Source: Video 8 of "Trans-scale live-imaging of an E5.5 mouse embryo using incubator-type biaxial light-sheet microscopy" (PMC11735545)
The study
The authors build a two-axis light-sheet microscope inside an incubator, test how laser scanning harms cells, and use it to follow single cells in one hemisphere of living mouse embryos around embryonic day 5.5, when the anteroposterior axis forms.

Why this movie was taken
It is one of three views (lateral, anterior, distal) of cell tracking in one embryo; this is the anterior view. The R26-H2B-EGFP embryo expresses EGFP-tagged histone H2B in all cells, so nuclei are fluorescent (grey). It was cultured in collagen gel at 37°C and 5% CO2; no other treatment is stated. Cells were tracked by hand. Coloured lines are cell tracks, showing a 300-min subset: green, distal visceral endoderm (DVE); blue (cyan on screen), visceral endoderm; yellow, epiblast. Single panel. The printed clock runs from 0:00 to 6:00 h over 61 frames, about 6 min apart. The printed scale bar appears to read 50 µm (small print, not certain).

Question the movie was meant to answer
How do cells of the DVE, the visceral endoderm and the epiblast move over these 6 h, and how do their movements compare?

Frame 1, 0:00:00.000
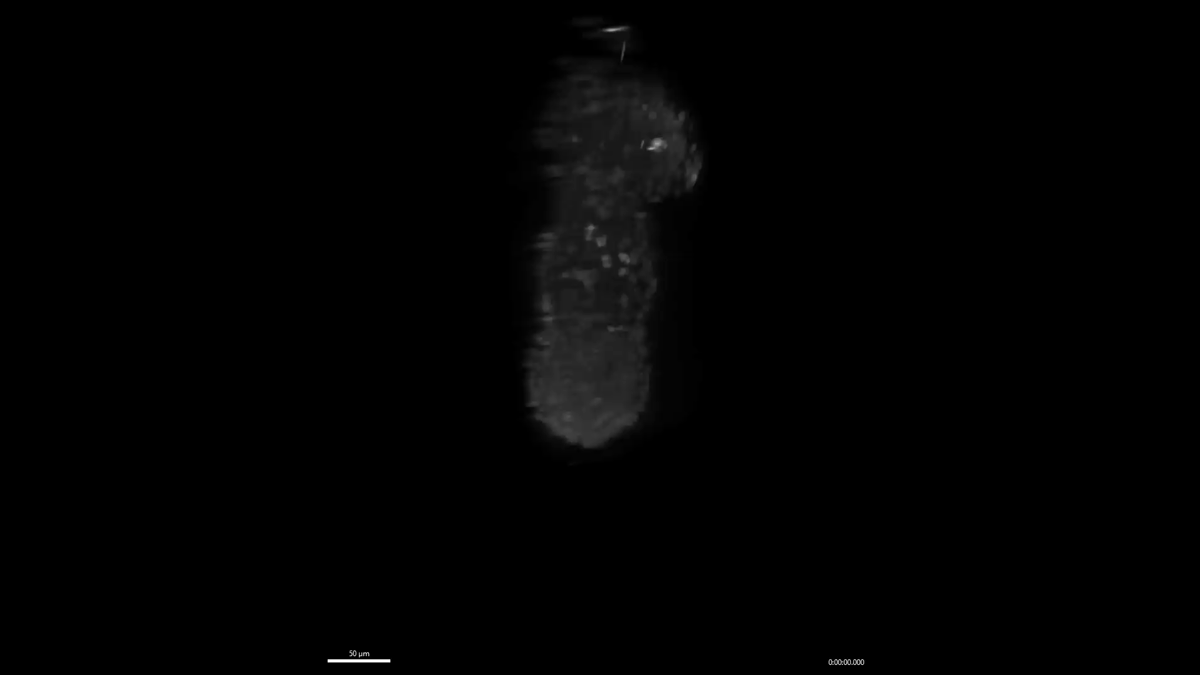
This is a mouse embryo at about E5.5, an egg cylinder of two main layers. Inside, the pluripotent epiblast fills the distal half, with extraembryonic ectoderm above it and the ectoplacental cone at the proximal end. A single-layered epithelium, the visceral endoderm, wraps the cylinder. From other work, visceral endoderm cells at the distal tip become the DVE, expressing Nodal and Wnt antagonists such as Cer1 and Lefty1. They then migrate proximally up one side, rearranging with neighbours within an intact epithelium, toward the embryonic–extraembryonic boundary. This shifts signalling inhibition to one side, which becomes anterior. The tracks will test whether DVE cells move directionally while the rest of the visceral endoderm and the epiblast move differently.

At the start, the embryo is an elongated, upright cylinder, roughly 90 µm wide by the printed scale, with a rounded distal tip and a bulge at its proximal end, probably ectoplacental cone. H2B-EGFP gives a dense, nearly continuous signal distally, as expected of crowded epiblast nuclei under endoderm. A faint transverse line above it probably marks the boundary with extraembryonic ectoderm. A few brighter nuclei proximal to it could hold condensed chromatin, from mitosis or death, or lie superficially. H2B labels every cell type, so DVE identity cannot be read here, and no tracks exist yet to show movement.

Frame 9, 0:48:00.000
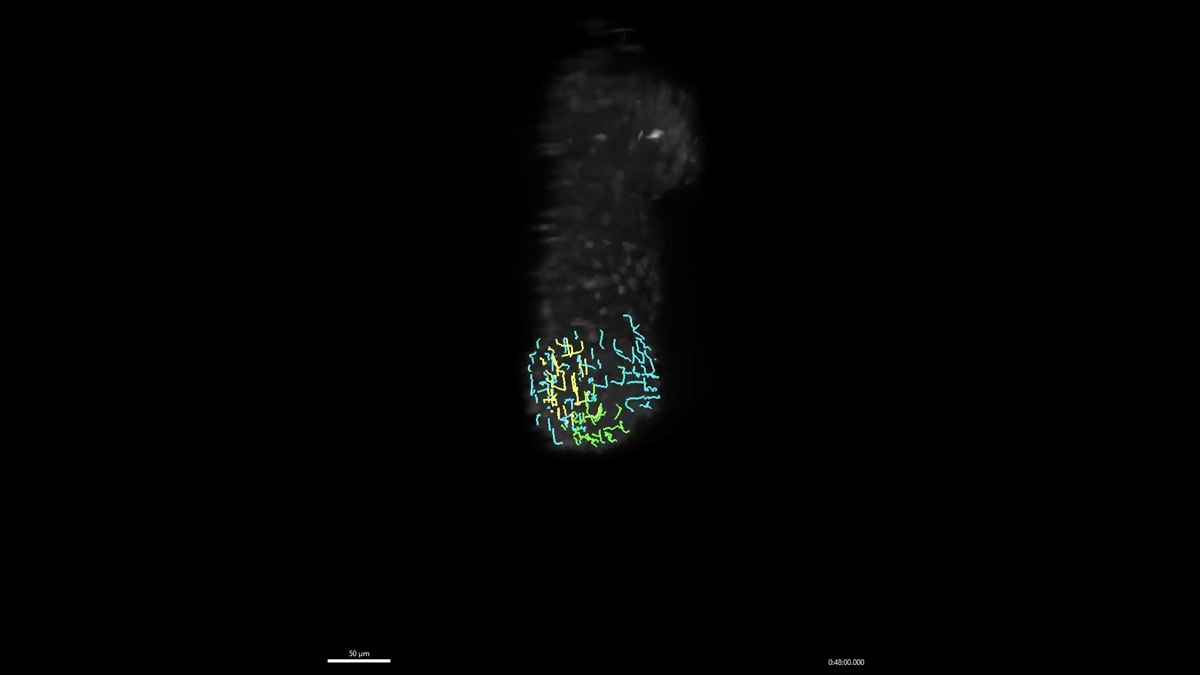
The DVE already opposes the tissue around it, although 48 min is too short to show sustained migration. DVE cells start at the distal tip, where most make short, bent or sideways tracks. A few extend about 10 µm proximally onto the anterior face, perhaps the first steps of directed migration through neighbour exchange. Movement over the tip toward the viewer is foreshortened here, so short tracks need not mean stationary cells.

Visceral endoderm cells share a direction: nearly all go distally, by about 3 µm on average, much as the tip descends. On one flank they also move outward, tracing longer oblique or transverse paths, as that side of the embryo widens by roughly 10 µm. Growth or stretching could carry them without active crawling.

Epiblast nuclei, tracked mainly in one half, also shift slightly distally, with some long proximodistal segments, several added abruptly. Displacement at division could explain such jumps. Interkinetic movement is a weaker fit, because it runs between the basement membrane and the central cavity, mostly across the axis.

Nuclei brighter than their surroundings persist proximally, which favours superficial position over brief mitotic condensation.

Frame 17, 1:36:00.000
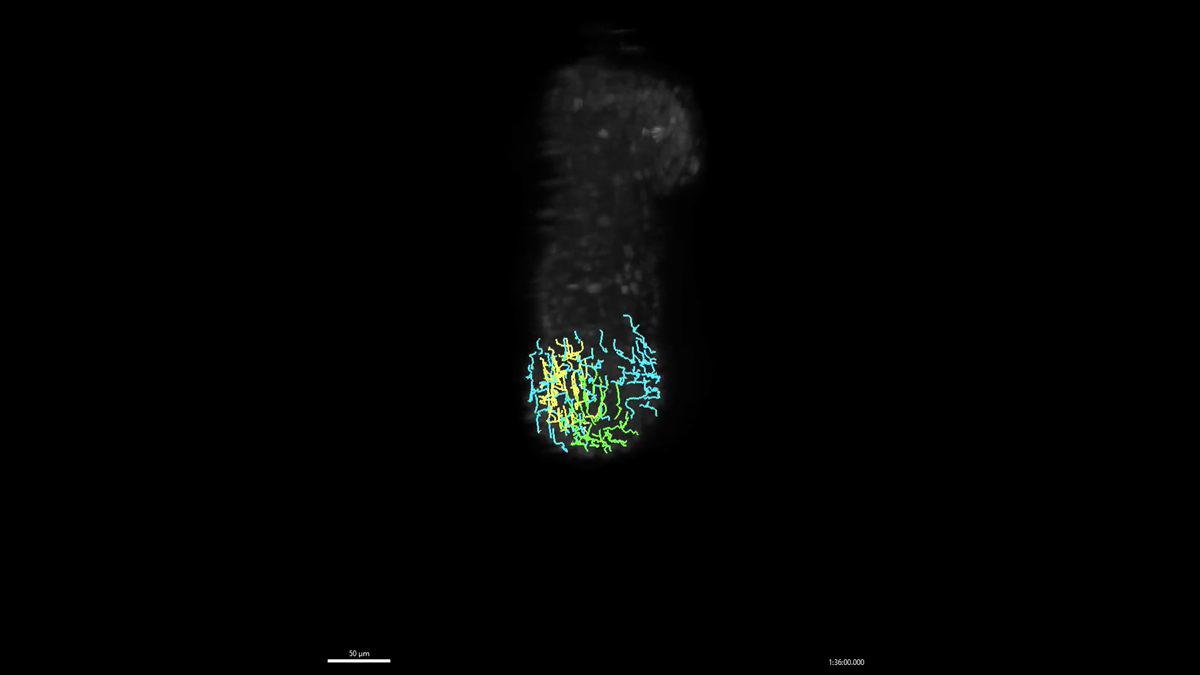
The DVE cells have now begun sustained migration. Several tracks that were short hooks at 0:48 lengthen steadily, frame by frame, into nearly parallel proximal paths of roughly 25–30 µm up the anterior face. This supports the earlier guess of directed migration. Others seem to stay at the tip with tangled or sideways paths, but the distal and lateral views of the same embryo (Videos 9 and 7) show several of these crossing the tip toward anterior by about 5–11 µm in this interval. Leaders and followers therefore move together, the followers mostly toward the viewer.

Visceral endoderm on the flanks does not join this ascent. On one flank, several cells extend distally toward the tip, and on the other most add little beyond a few short distal extensions. The lateral view shows flank cells shifting distally and posteriorly. Such opposite movement could reflect endoderm closing in behind the departing DVE, but the tip also descends about 5 µm, so growth or drift may contribute.

Epiblast paths become denser without shared net advance, and their new steps are no longer mainly proximodistal. INM-like nuclear movement is known in E5.5 epiblast (PMC3704669) and could contribute, though these tracks do not isolate apicobasal motion.

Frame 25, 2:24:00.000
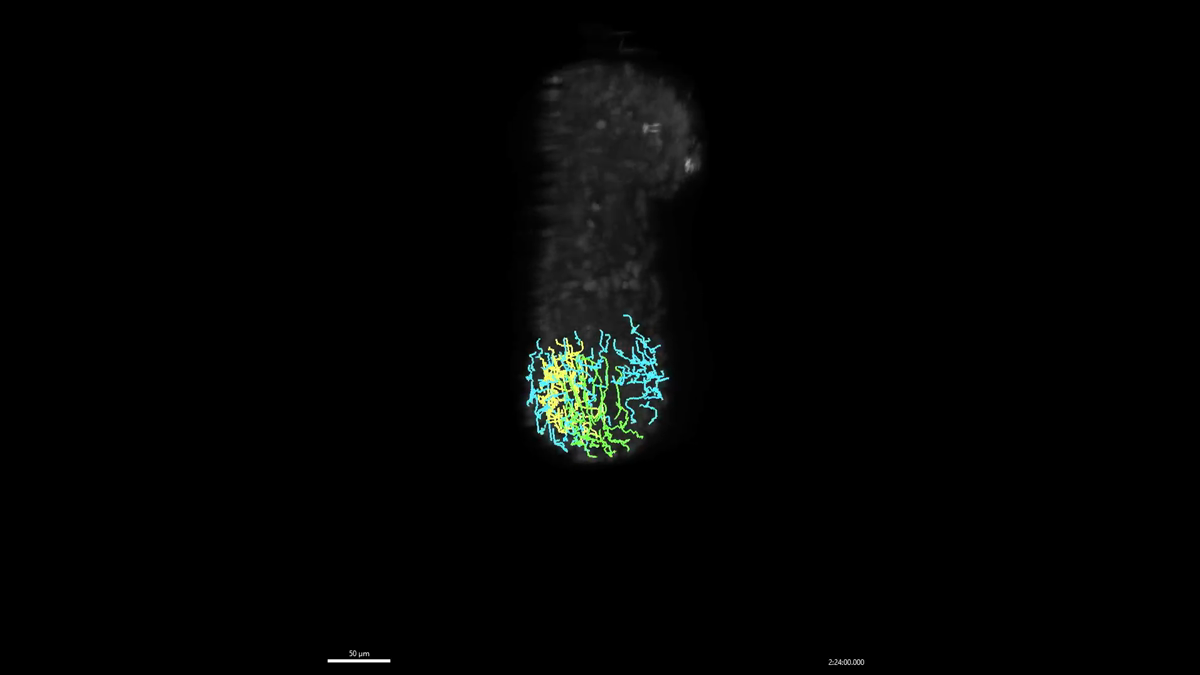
The DVE continues its ascent, front and rear together. Leading cells advance another 10–14 µm or so proximally over 48 min, still in near-parallel paths. Several tracks near the tip that were tangled or sideways straighten and turn proximally, so followers probably move up as neighbours ahead vacate space. A few at the tip seem to move sideways or distally, yet in the lateral and distal views of the same embryo (Videos 7 and 9) rear cells keep crossing the tip toward anterior by about 4–8 µm, a movement largely foreshortened here.

Flanking visceral endoderm again adds only short outward or distal steps. One cell ahead of the DVE turns back proximally, perhaps pushed by the arriving leaders; other work reports endoderm ahead of the AVE moving proximally to the extraembryonic boundary (PMC3042994). Epiblast paths thicken within the same territory, again suggesting local movement rather than migration.

In the extraembryonic region, one nucleus brightens at about 2:06, becomes two bodies by 2:18, about 18 µm apart, and these then dim: probably mitosis, with chromatin condensing, separating and decondensing. So at least some bright proximal nuclei are dividing; superficial position cannot explain them all.

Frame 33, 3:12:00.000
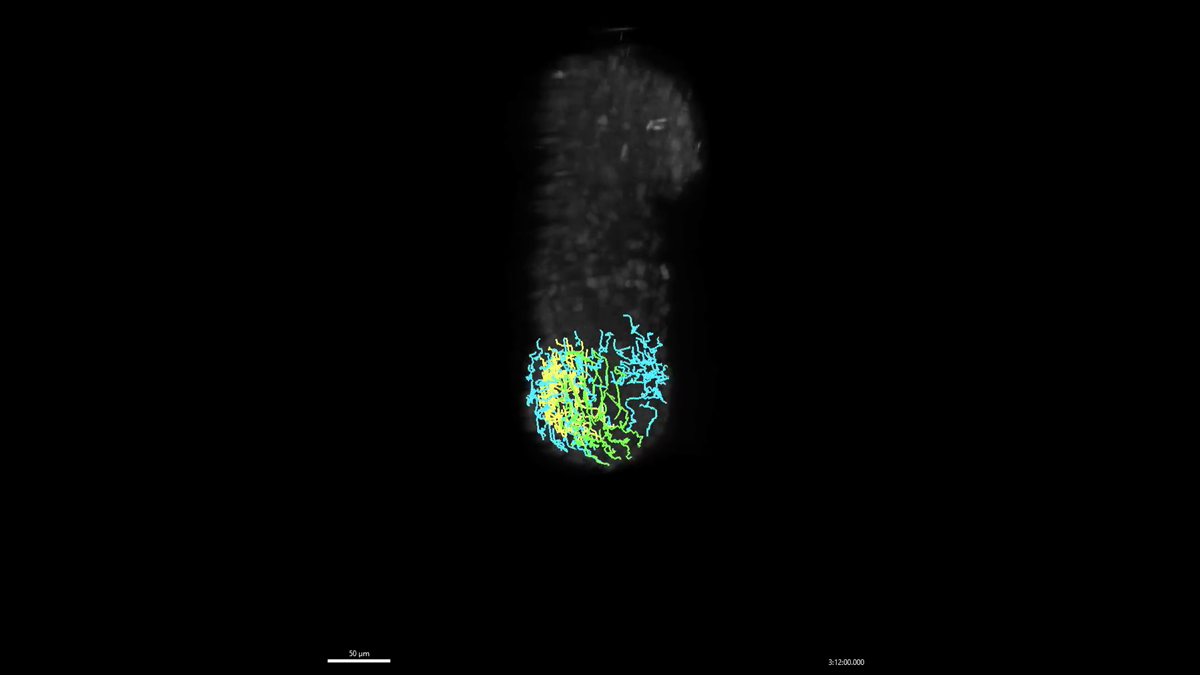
The front of the DVE slows while its rear keeps coming. Leading cells gain only about 5 µm over 48 min, roughly half the previous step, and some tracks curl sideways at their ends. In other work, these cells stop proximal movement and turn laterally at the embryonic–extraembryonic boundary (PMC3274502). These may be starting to do so, or endoderm ahead may be resisting them. Behind them, a straight oblique segment appears abruptly at about 2:42, perhaps a daughter displaced by division.

Tip cells look as if they extend distally or sideways, but the lateral and distal views of the same embryo (Videos 7 and 9) show rear DVE cells still travelling toward anterior, by up to about 10 µm. Here their path follows the curved tip toward the viewer. The tip also descends about 6 µm while the proximal end appears to rise, so elongation contributes more than whole-embryo drift. One flanking visceral endoderm cell moves about 10 µm distally, opposite to the DVE, while epiblast paths again mainly thicken in place.

Near the faint transverse line, one nucleus brightens briefly at about 3:06, possibly in mitosis. A bright body in the proximal bulge persists through the interval, too long for ordinary anaphase; dying cells or debris on the surface are likelier.

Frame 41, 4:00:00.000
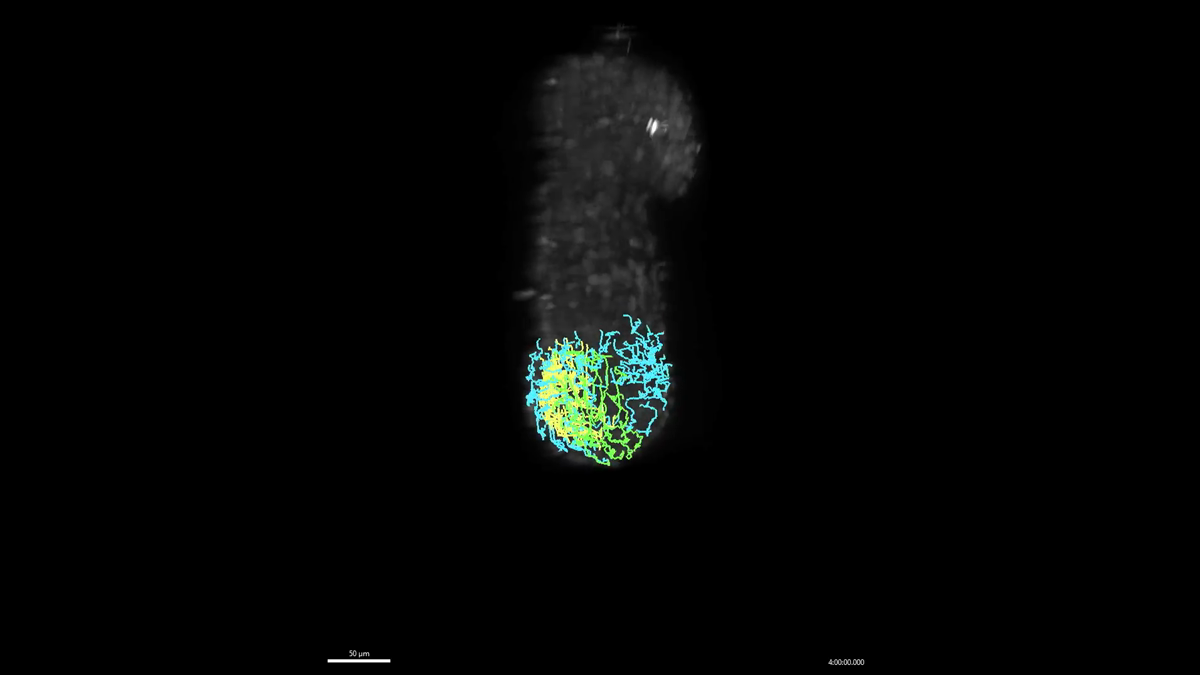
The DVE front has largely stopped climbing and now turns sideways. Its leading cells gain little or no proximal distance over 48 min, while one front track adds a transverse segment of roughly 10 µm late in the interval. A visceral endoderm cell just ahead also turns transversely. This strengthens the guess of lateral spreading: in other work, endoderm ahead of the AVE is likewise deflected sideways near the extraembryonic boundary (PMC3042994). The embryo does not visibly lengthen further, so elongation is unlikely to cause the turn.

At the rear, tip DVE cells make curved, looping paths here, but the lateral view of the same embryo (Video 7) shows several still moving about 4–7 µm anteriorly, so the rear has not stopped with the front. One flanking visceral endoderm cell moves distally by several micrometres, and another turns transversely behind the DVE, perhaps filling vacated space. Epiblast paths again stay within their territory. From about 3:54–4:00, bright bodies appear outside the extraembryonic outline on one side, possibly shed or surface cells.

The bright body in the proximal bulge flares at 3:54 and looks like two plates at 4:00. In Video 3 of the same embryo it is a ragged clump on the bulge's surface, so dying cells or debris fit better than anaphase.

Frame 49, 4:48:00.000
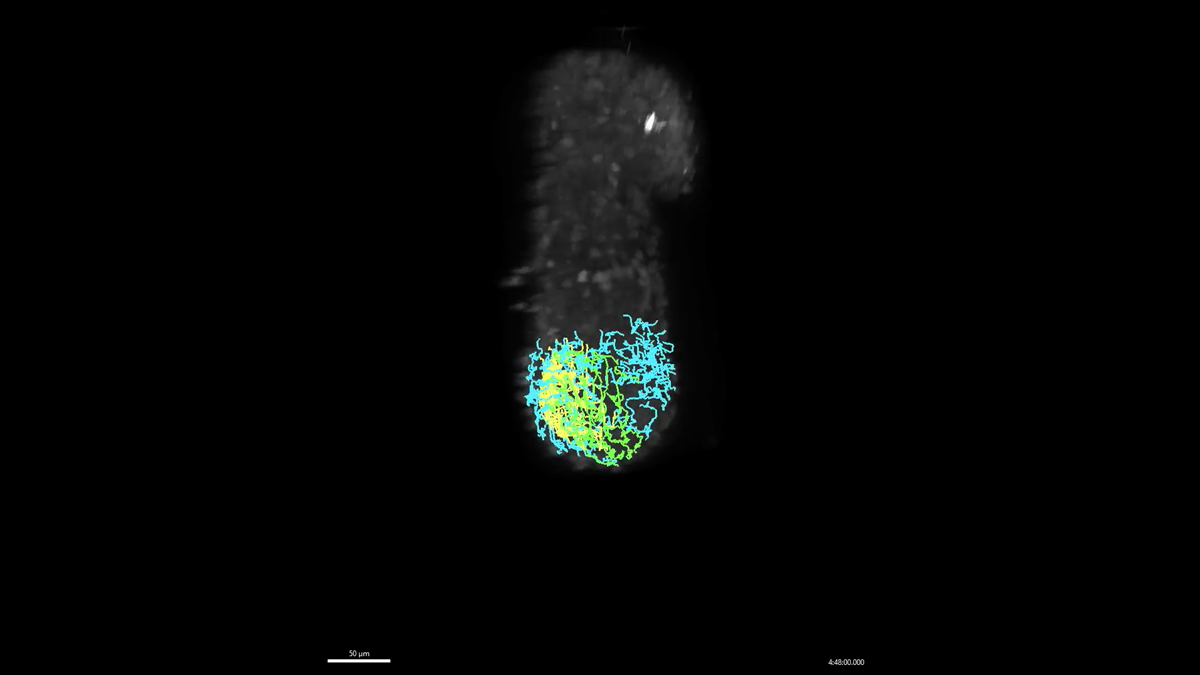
The DVE front keeps spreading sideways rather than climbing. It gains almost no proximal distance over 48 min, while one cell just behind it extends roughly 10 µm transversely toward the flanking visceral endoderm. This supports the stop-and-spread reading, though resistance ahead remains possible. At the tip, rear DVE cells seem nearly stationary here, but in the lateral view of the same embryo (Video 7) at least one still advances about 10 µm toward anterior, closing the distance to the halted front.

Visceral endoderm on the flank mostly adds small steps, some a few micrometres outward, as the embryonic region widens from about 123 to 130 µm and the tip descends about 4 µm. Growth or stretching could carry these cells. On the opposite side, the bright bodies that appeared beyond the extraembryonic outline at about 4:00 increase, and later ones lie beside the embryonic region. They sit outside the visceral endoderm, so shed cells or cells on a surrounding membrane are likelier than endoderm migrating out. Epiblast tracks again change little, consistent with local movement without collective advance.

In the proximal bulge, the bright body that looked paired at 4:00 becomes compact by about 4:24 and stays bright. It never separates into daughters that dim, so dying cells or surface debris remain the better reading.

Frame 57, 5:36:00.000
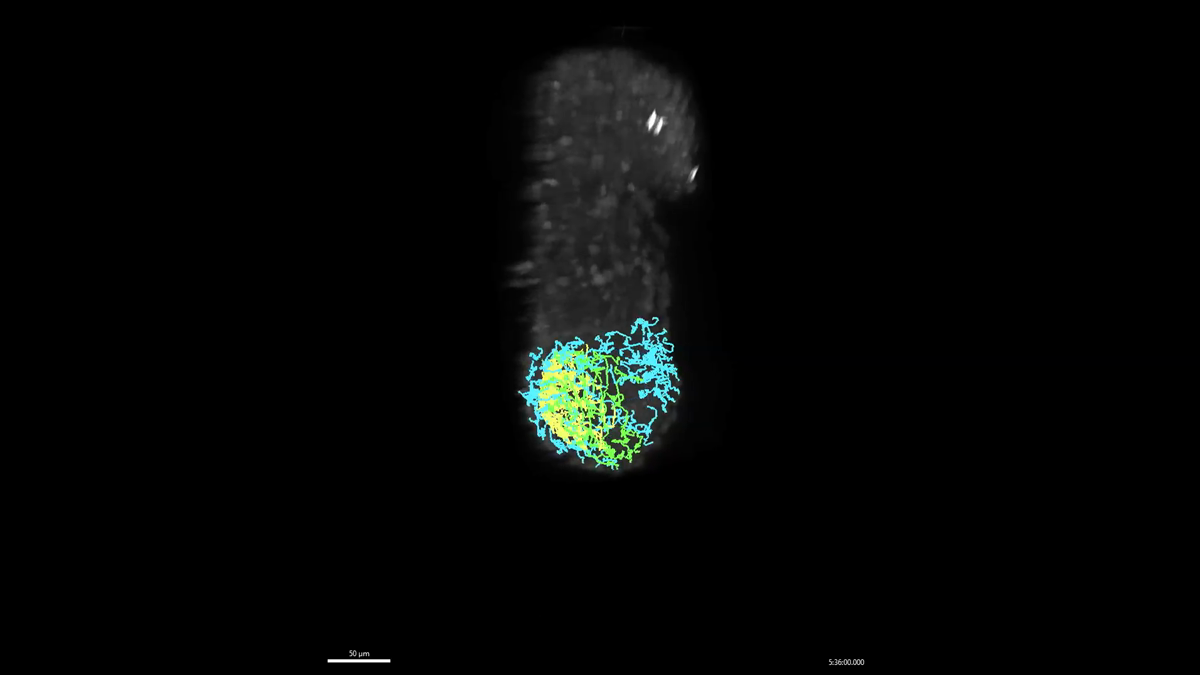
The DVE stays in its stop-and-spread phase. Its leading cells gain no clear proximal ground over 48 min, and the rear cells at the tip now add only short steps, which the lateral view of the same embryo (Video 7) confirms, so the population as a whole mostly holds its position. Resistance from endoderm ahead still cannot be excluded. After 5:00 the 300-min window starts erasing the earliest segments, so the gap opening in one flank visceral endoderm loop reflects lost history, not a retreating cell.

The endoderm keeps making small local moves: one flank cell near the tip moves distally by roughly 5–10 µm, and another on the opposite flank steps outward by about 5 µm. Epiblast paths again stay within their territory.

In the proximal bulge, the compact bright body looks like two parallel bodies at about 5:18 and remains so through 5:36, too long for ordinary anaphase. Video 3 shows a ragged clump on the surface throughout, so the changing single and paired appearance here probably reflects how its fragments are sampled in depth. It fits dying cells or debris. A second bright body at the bulge's edge is visible from about 4:54; one flickered near there around 2:00–2:42 too.

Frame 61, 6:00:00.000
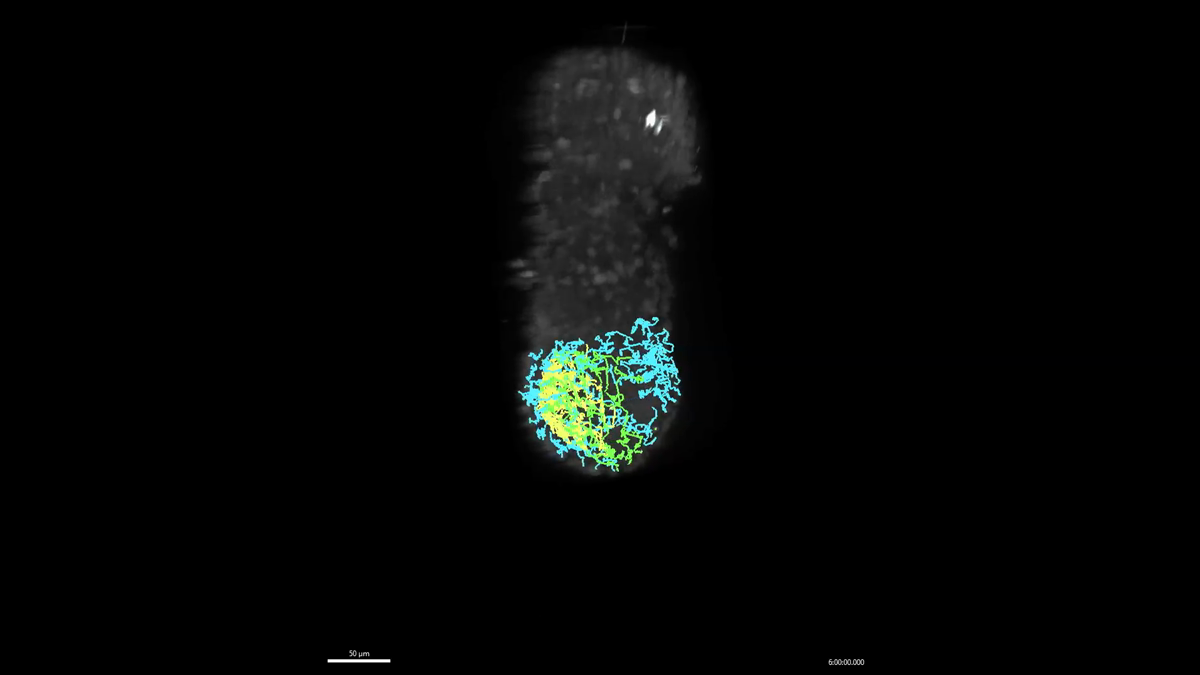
The DVE ends the movie holding its position on the anterior face. Its front gains no clear proximal ground in these 24 min, and tip cells add only short steps. Flanking visceral endoderm and epiblast also make little net advance. The tracks thin mainly because the window now drops movement before 1:00, so this is not cells withdrawing.

Over 6 h, only the DVE shows a shared directional climb: its front moves fast until about 2:24, then slows and turns partly sideways, while the companion lateral view shows its rear still crossing the tip until about 4:48. Visceral endoderm first shifts distally together with the descending tip, then moves locally in varied directions. Epiblast nuclei stay within their territory. Active rearrangement probably drives the DVE, and a barrier near the extraembryonic boundary or resistance ahead could explain its arrest.

In the proximal bulge, the bright surface clump remains, with one part shrinking and dimming by 5:54. It has never resolved into two daughters, which again favours dying cells or debris over division. The body at the bulge's edge fades by about 5:48, while a nucleus just distal to the bulge brightens, possibly entering mitosis.

